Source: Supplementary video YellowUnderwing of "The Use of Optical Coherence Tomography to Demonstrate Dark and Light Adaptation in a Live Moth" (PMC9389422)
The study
The author uses an ophthalmic OCT scanner (Topcon 2000, near-infrared, 850 nm) to image the superposition compound eyes of live, wild-caught moths non-invasively, through the wall of a clear specimen pot, under different light conditions.

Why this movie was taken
It is one of two time-lapses made to follow one eye over time. By its file name the insect is a yellow underwing moth (exact species not stated). Moths were kept in the dark for at least an hour and first scanned in darkness; then room lights and a white LED were used. Each image is a cross-section, with the outer eye surface at the top; inwards come the crystalline cone layer, the clear zone and the rhabdom layer. There is no stain: grey level reports returned near-infrared light. The sequence is assembled from separate scans, aligned on the back of the cone layer; the moth can move between scans. Printed labels give state and minutes, starting at "fully dark adapted, 0 mins". Scale not stated; a white line in the last frame is unexplained.

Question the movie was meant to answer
Does the appearance of the eye's layers change after the light is turned on, and if so where and when?

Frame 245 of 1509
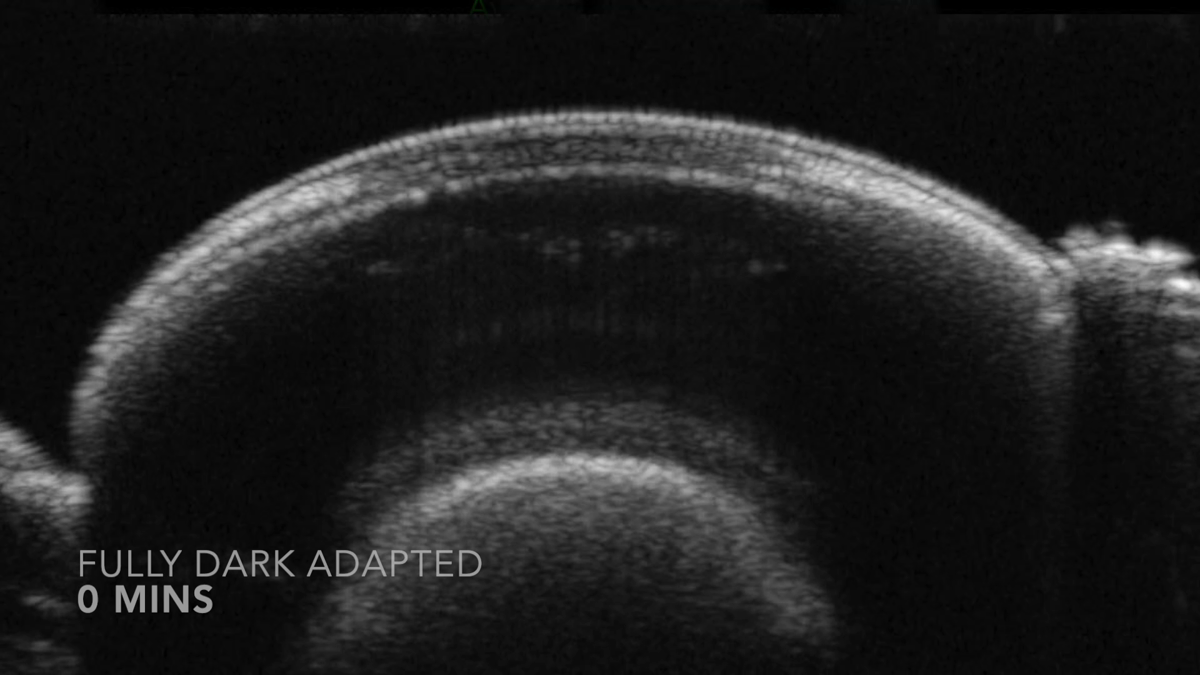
This is a moth's superposition compound eye, which gathers dim light by pooling it. Many facets and their crystalline cones bend rays across a wide clear zone onto the same rhabdoms, the light-sensitive rods of the photoreceptor cells. In other moths, screening pigment sits between the cones in darkness, then moves inward through the pigment cells in light over minutes, intercepting the oblique rays that cross between ommatidia. That trades sensitivity for protection. The experiment asks whether this adjustment shows up in the live eye as altered near-infrared scattering, and at what depth and time.

The eye is now labelled fully dark adapted, and its structure fits an open light path. The cornea and cones form a thin layered shell with a sharp, bright inner edge, probably where the cone tips and withdrawn pigment lie. Beneath it the clear zone returns little light apart from sparse specks and a faint deeper band, which could be cell nuclei, tracheal elements or internal reflections. Deep in the eye, the rhabdom layer appears as a grainy domed band over a brighter arc, perhaps its basal boundary or reflective tracheal tapetum. Its visibility shows that the beam reaches the retina and returns, though pigment itself is not identified directly.

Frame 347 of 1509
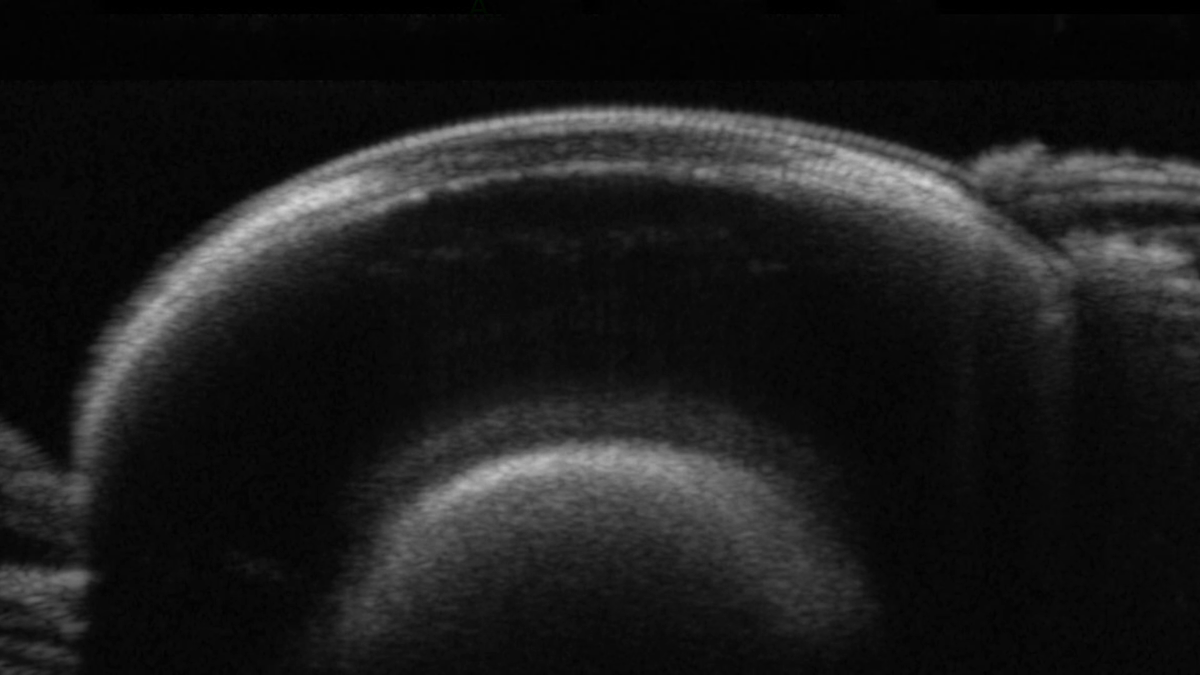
The eye shows no physiological response yet. The dark-adapted cross-section stays unchanged for most of this interval because one scan is being held, so it says nothing about how stable the eye is over real time. The current image blends that scan with the next one, which carries no label yet, so I can't tell whether this next state is lit.

The moth's head or the section plane has probably shifted between scans. A second, higher contour of the head tissue and scales appears beside the original eye margin, giving two overlapping edges. The main architecture is shared by both scans: a layered cornea and cone shell, a dark clear zone, and a rhabdom dome over its bright arc. The clear-zone specks and faint deeper band have weakened, and the rhabdom grain looks smoother, but averaging two mismatched sections would do that without any pigment movement. Judging whether pigment has moved needs the next scan on its own.

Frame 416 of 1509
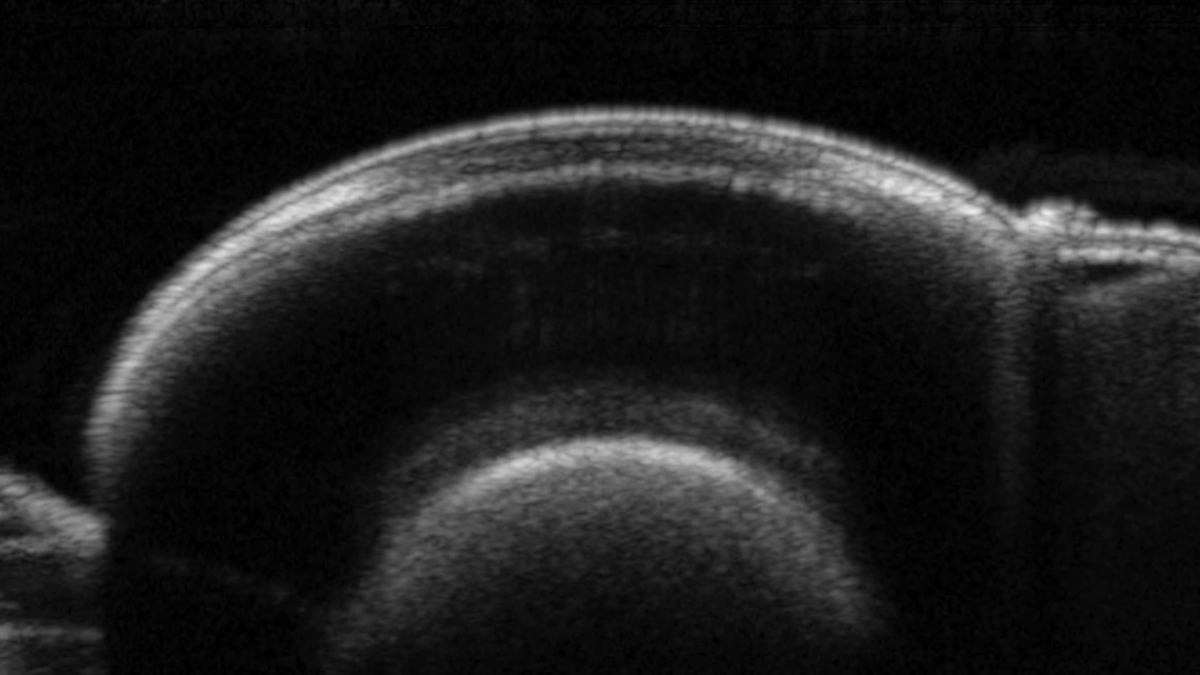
By the scan labelled 1.5 minutes, the eye shows no clear inward pigment movement. Seen alone, that scan keeps a sharp bright inner cone edge, a mostly dark clear zone and a visible rhabdom layer over its bright arc. The clear-zone specks are faint but still there. The label gives no lighting state; if it counts from lights on, pigment may have barely started moving, or its early movement may scatter too little near-infrared light to detect.

The next scan, unlabelled here, has now almost replaced it. Faint streaks run along the depth axis in the central clear zone, but the dark-adapted scan had similar streaks at this depth, making up its faint deeper band, so they are no sign of pigment spreading. They probably follow ommatidial columns, perhaps retinula cells or their nuclei; in another noctuid, most retinula cell nuclei lie in a group midway down the ommatidium (PMC13086690). The inner cone edge looks slightly broader and less crisp, yet the eye's border with the head has also shifted, so a different section could explain that. The rhabdom layer still returns light much as before, so any new screening hasn't noticeably blocked the scanner's beam.

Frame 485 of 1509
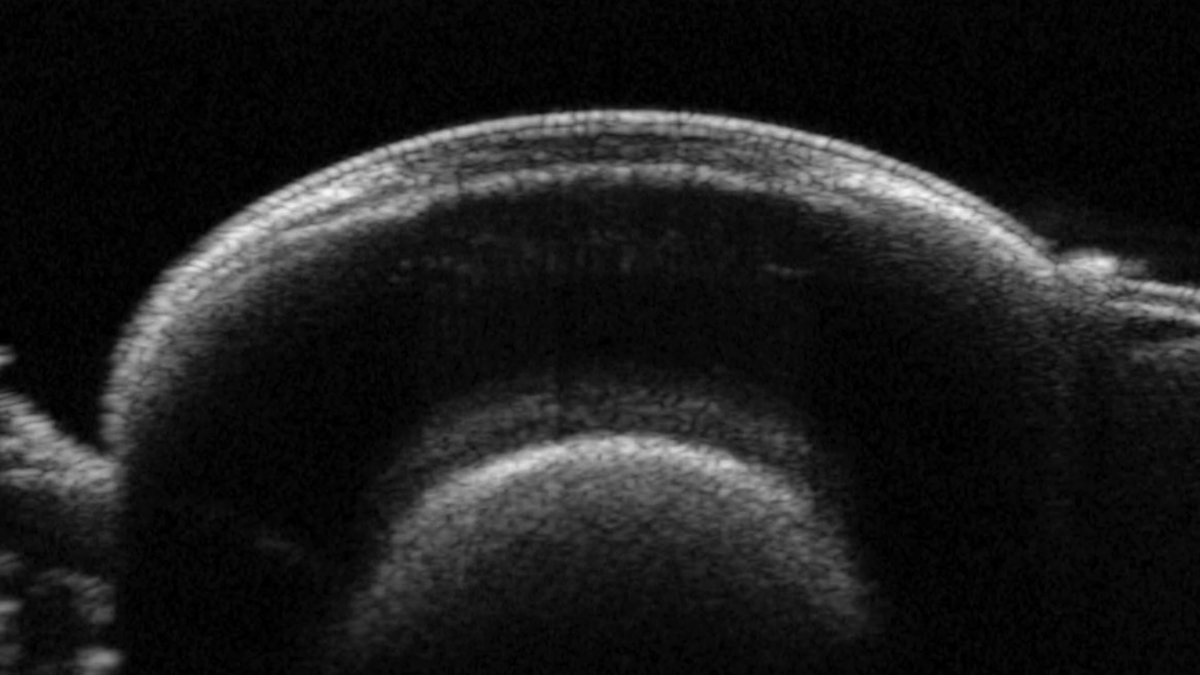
By the scan labelled 4 minutes, the eye still shows no convincing light response. If the clock started at lights on, inward pigment movement is either slow to begin or not yet visible in near-infrared scattering. That scan is simply held for most of the interval, so its constancy isn't evidence of a stable eye.

The following scan, still unlabelled, also has fine streaks along the ommatidial axis, now clearest around the speck row rather than deeper in the clear zone. Streaks whose depth changes from scan to scan, and which the dark-adapted eye also had, probably depend on the section or beam angle. The head margin has changed again, and the bright column beneath it has faded, so the moth or section plane probably shifted.

The outer clear zone now looks faintly grainier down to the speck band, while the deeper part stays dark. Early pigment entry from the cone side could do this, but coarser speckle throughout this scan could too. The rhabdom layer and its bright arc still return light, so the scanner's path to the retina remains open.

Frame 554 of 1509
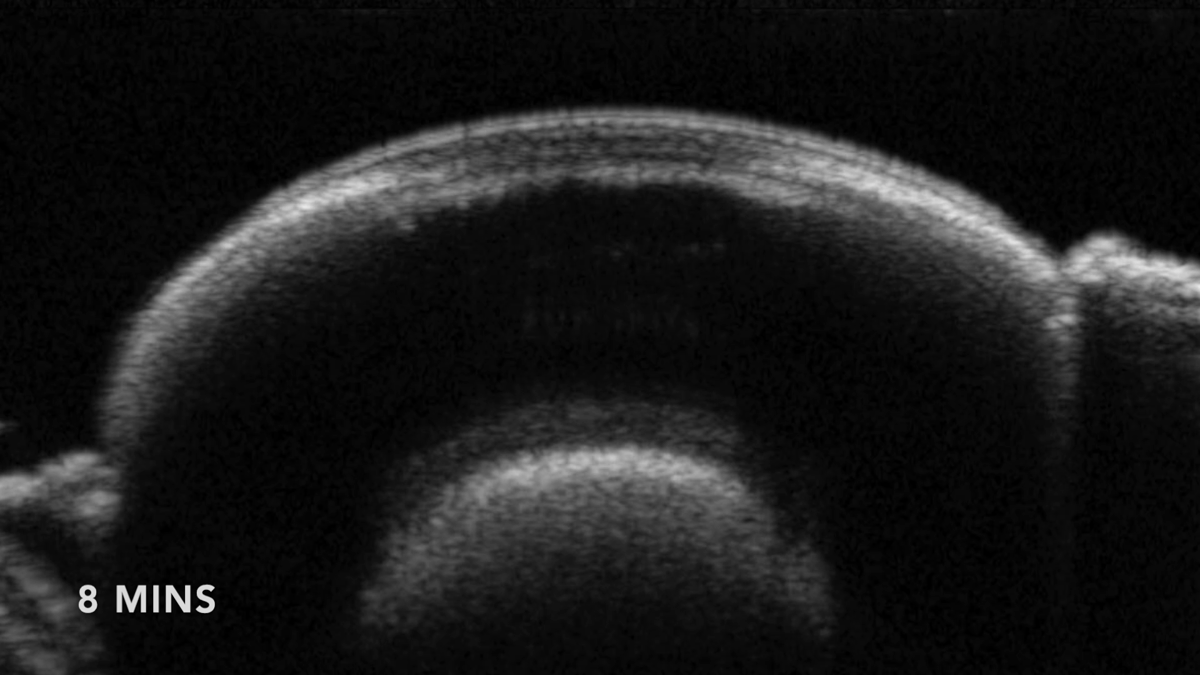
The eye may be starting its light response at the back of the cone layer, but the evidence is still weak. Between the scans labelled 6 and 8 minutes, the crisp inner cone edge becomes more ragged, and on the flanks it merges into a thicker scattering band with a small clump projecting inward. Pigment granules leaving the spaces between cones could do this, advancing unevenly from one pigment cell to the next.

The clear zone itself has become darker, and its outer graininess is gone. That counts against my suggestion that the graininess was pigment entry; speckle is likelier. Few specks remain. A faint second row lies deeper along the central axis, at about the depth of the deeper band in the dark-adapted scan, so it is probably the same structure cut again, perhaps retinula cell nuclei or an internal reflection, rather than anything light produced.

The rhabdom layer still returns light centrally but looks narrower and dimmer on one flank. Thickened scatter above could be shadowing it, yet the head margin has changed on both sides, so a shifted section could explain this and the ragged edge too.

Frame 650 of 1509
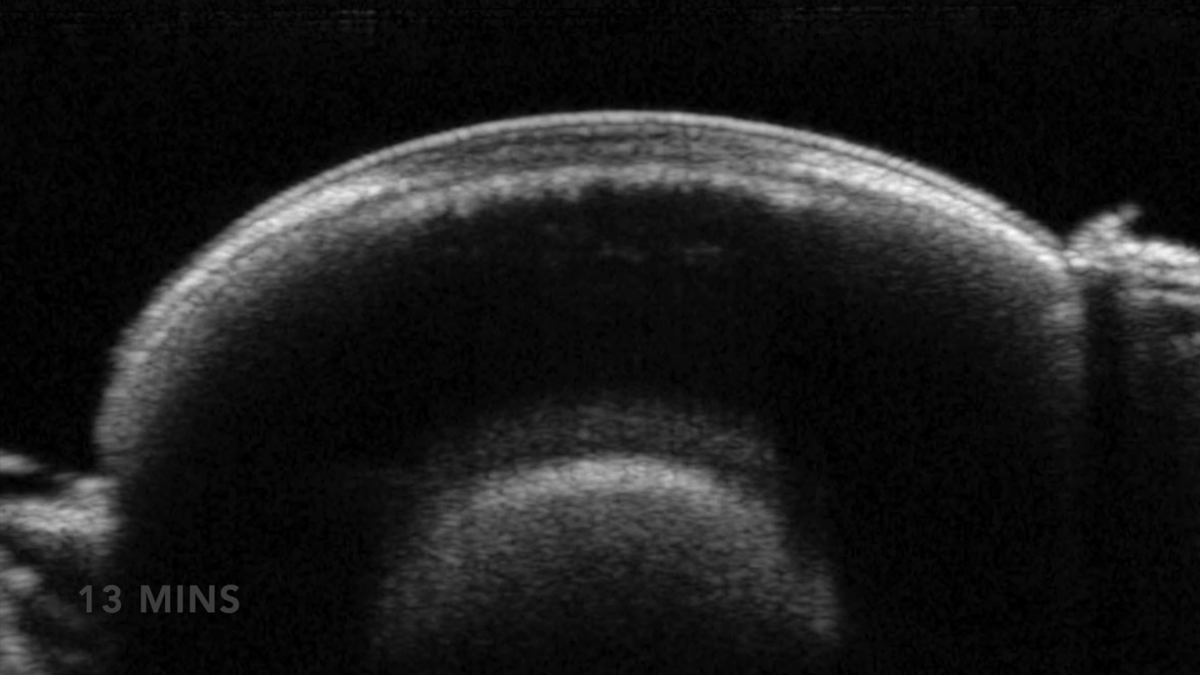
The eye's light response, if this is one, now shows at two depths. In the scan labelled 13 minutes, the inner cone edge is ragged along more of its central length, with small scattering tufts projecting into the clear zone. This roughness has persisted across two separate scans, although the head margin has shifted again. Pigment granules are probably beginning to move down the pigment cells between the cone tips, further in some cells than in others, but a different cut through the cone tips could also roughen the edge.

Deep in the eye, the rhabdom band stays cut short on the flank where it dimmed at 8 minutes, and the bright arc beneath it has drawn in at both flanks, to about 90% of its 8-minute width and about 80% of its width at 1.5 to 6 minutes. Its centre remains nearly as bright. Pigment collecting around the cones would block oblique paths first, so the superposition aperture may be starting to narrow; tilt remains possible.

Just below the cones, faint scatter lies around the speck row, too sparse to call pigment. The deeper second row isn't visible in this section. Most of the clear zone remains dark.

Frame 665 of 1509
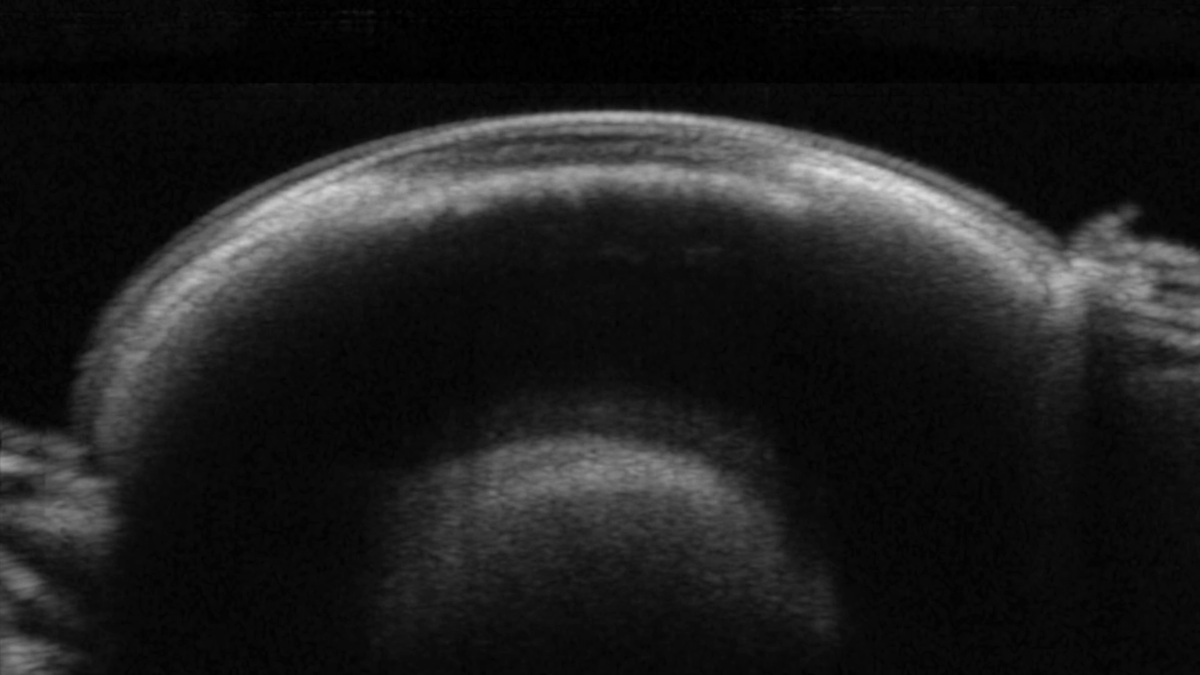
The eye may be entering a new state, but this interval only blends the 13-minute scan into an unlabelled one, so the smooth transition isn't pigment moving in real time. The tufts at the back of the cone layer are softening into a more continuous scattering band, and the flank on one side is thicker and brighter. Pigment filling in between the cone tips could do this, but so could averaging two mismatched edges: a second corneal outline and new head-scale contours show that the moth or section has shifted.

The bright arc beneath the rhabdoms now lies closer to the cones, and the rhabdom band above it is fainter and narrower. The retina is unlikely to have migrated outward; a different section or tilt is likelier. Screening pigment could be dimming the rhabdoms, but the scan itself must be seen alone to judge. The clear zone's slight greyness extends outside the eye too, so it reflects scan background, not pigment.

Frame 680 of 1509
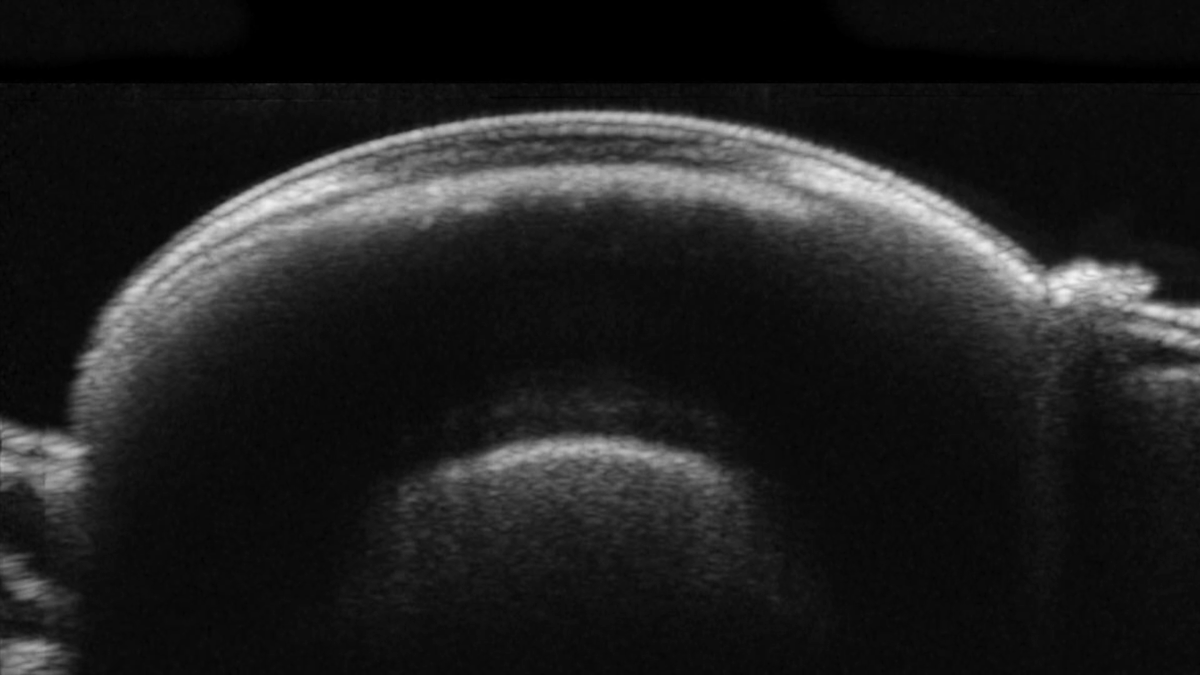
The eye now shows its clearest response so far: scatter just behind the cones has roughly doubled since 13 minutes, across the centre and both flanks. With the new, still unlabelled scan almost alone, most tufts at the inner cone edge have gone, leaving a smoother, thicker band with a few small clumps and a soft inward gradient. Pigment has probably filled the gaps between the cells that advanced first, although the shifted head scales mean the tufts may have belonged to the earlier section. There is still no pigment front crossing the clear zone.

The retina argues against uniform shadowing. The arc beneath the rhabdoms is thin and crisp, with its centre as bright as before, while the rhabdom band above it is faint and narrow; pigment near the cones should dim both along the same path. Altered scattering within the rhabdom layer, or a changed section, fits better. In another noctuid, the rhabdoms within the clear zone shrink almost to nothing in light (PMC10889546), a possible cause. The arc's position closer to the cones isn't a light response, because it lay just as close at 4 and 6 minutes. The clear-zone specks have nearly vanished, either masked or outside this section.

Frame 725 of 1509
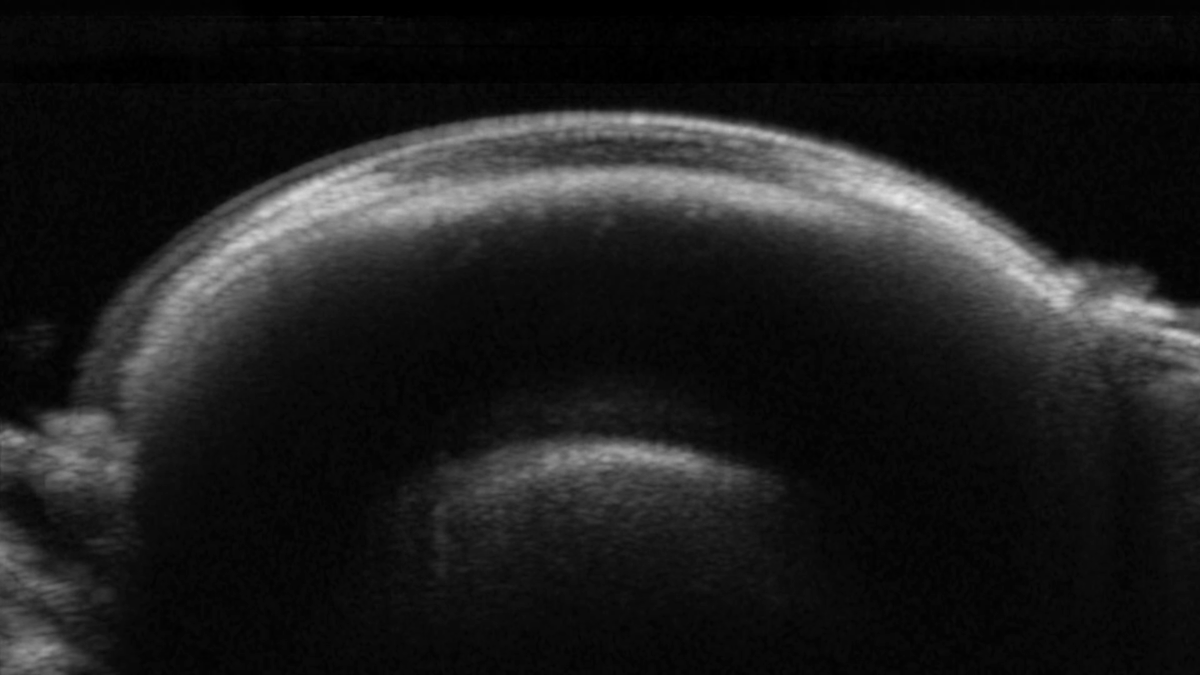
The eye still shows no pigment front crossing the clear zone. The smooth band behind the cones belongs to the scan now labelled 16 minutes, three minutes after the tufted one. That is long enough for pigment granules to fill in between cone tips, but holding this scan for most of the interval adds no evidence that they did.

The next, unlabelled scan now contributes slightly more than half of the blend. Small clumps reappear just inside the central cone edge, so the smoother edge at 16 minutes may partly have reflected the section. These clumps could be pigment leading in some cells, or the specks seen earlier. The apparent double flank is two overlapping eye outlines, with the head scales displaced too, not a thicker pigment layer.

The arc beneath the rhabdoms looks softer and lopsided because two arcs with displaced centres are superimposed, so its shape here says nothing about the retina. It keeps nearly the same depth in both scans. Grainy scatter continues beneath it, so my reading of the arc as the retina's base is uncertain; it could lie within the rhabdom layer or at its outer face.

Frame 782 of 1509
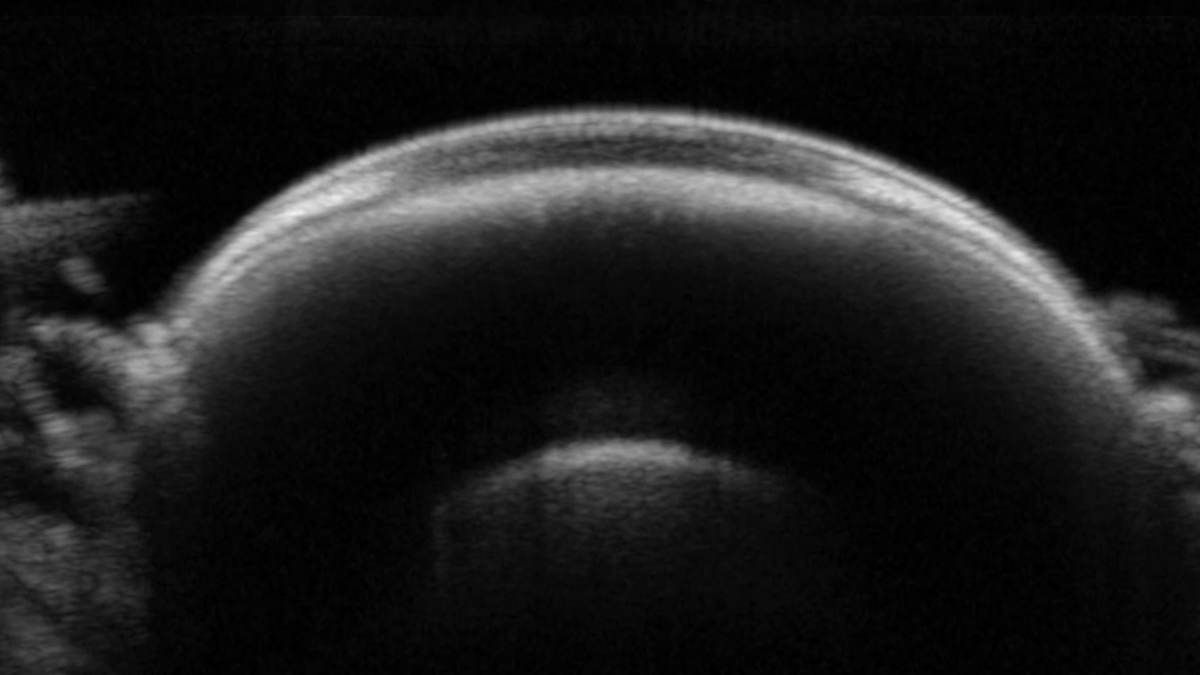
The eye shows the more diffuse pattern expected if screening pigment is spreading, though an abrupt section change prevents a firm conclusion. In the 17-minute scan, held for most of the interval, small clumps dot the back of the central cone layer above a mostly dark clear zone. In the next, unlabelled scan, which supplies the larger part of the blend, the band behind the cones is thicker and its scatter fades further inward, while a few small central clumps remain. Pigment granules dispersing down the pigment cells could do this, but so could cutting the cone tips differently: the head scales meet the eye higher on one side and lower on the other.

The arc was crisp in the 17-minute scan alone. It now stays at the same depth and bright centrally, while its flanks and the scatter beneath them dim. Inward pigment should block oblique paths first, so the superposition aperture may be narrowing further; tilt remains an alternative.

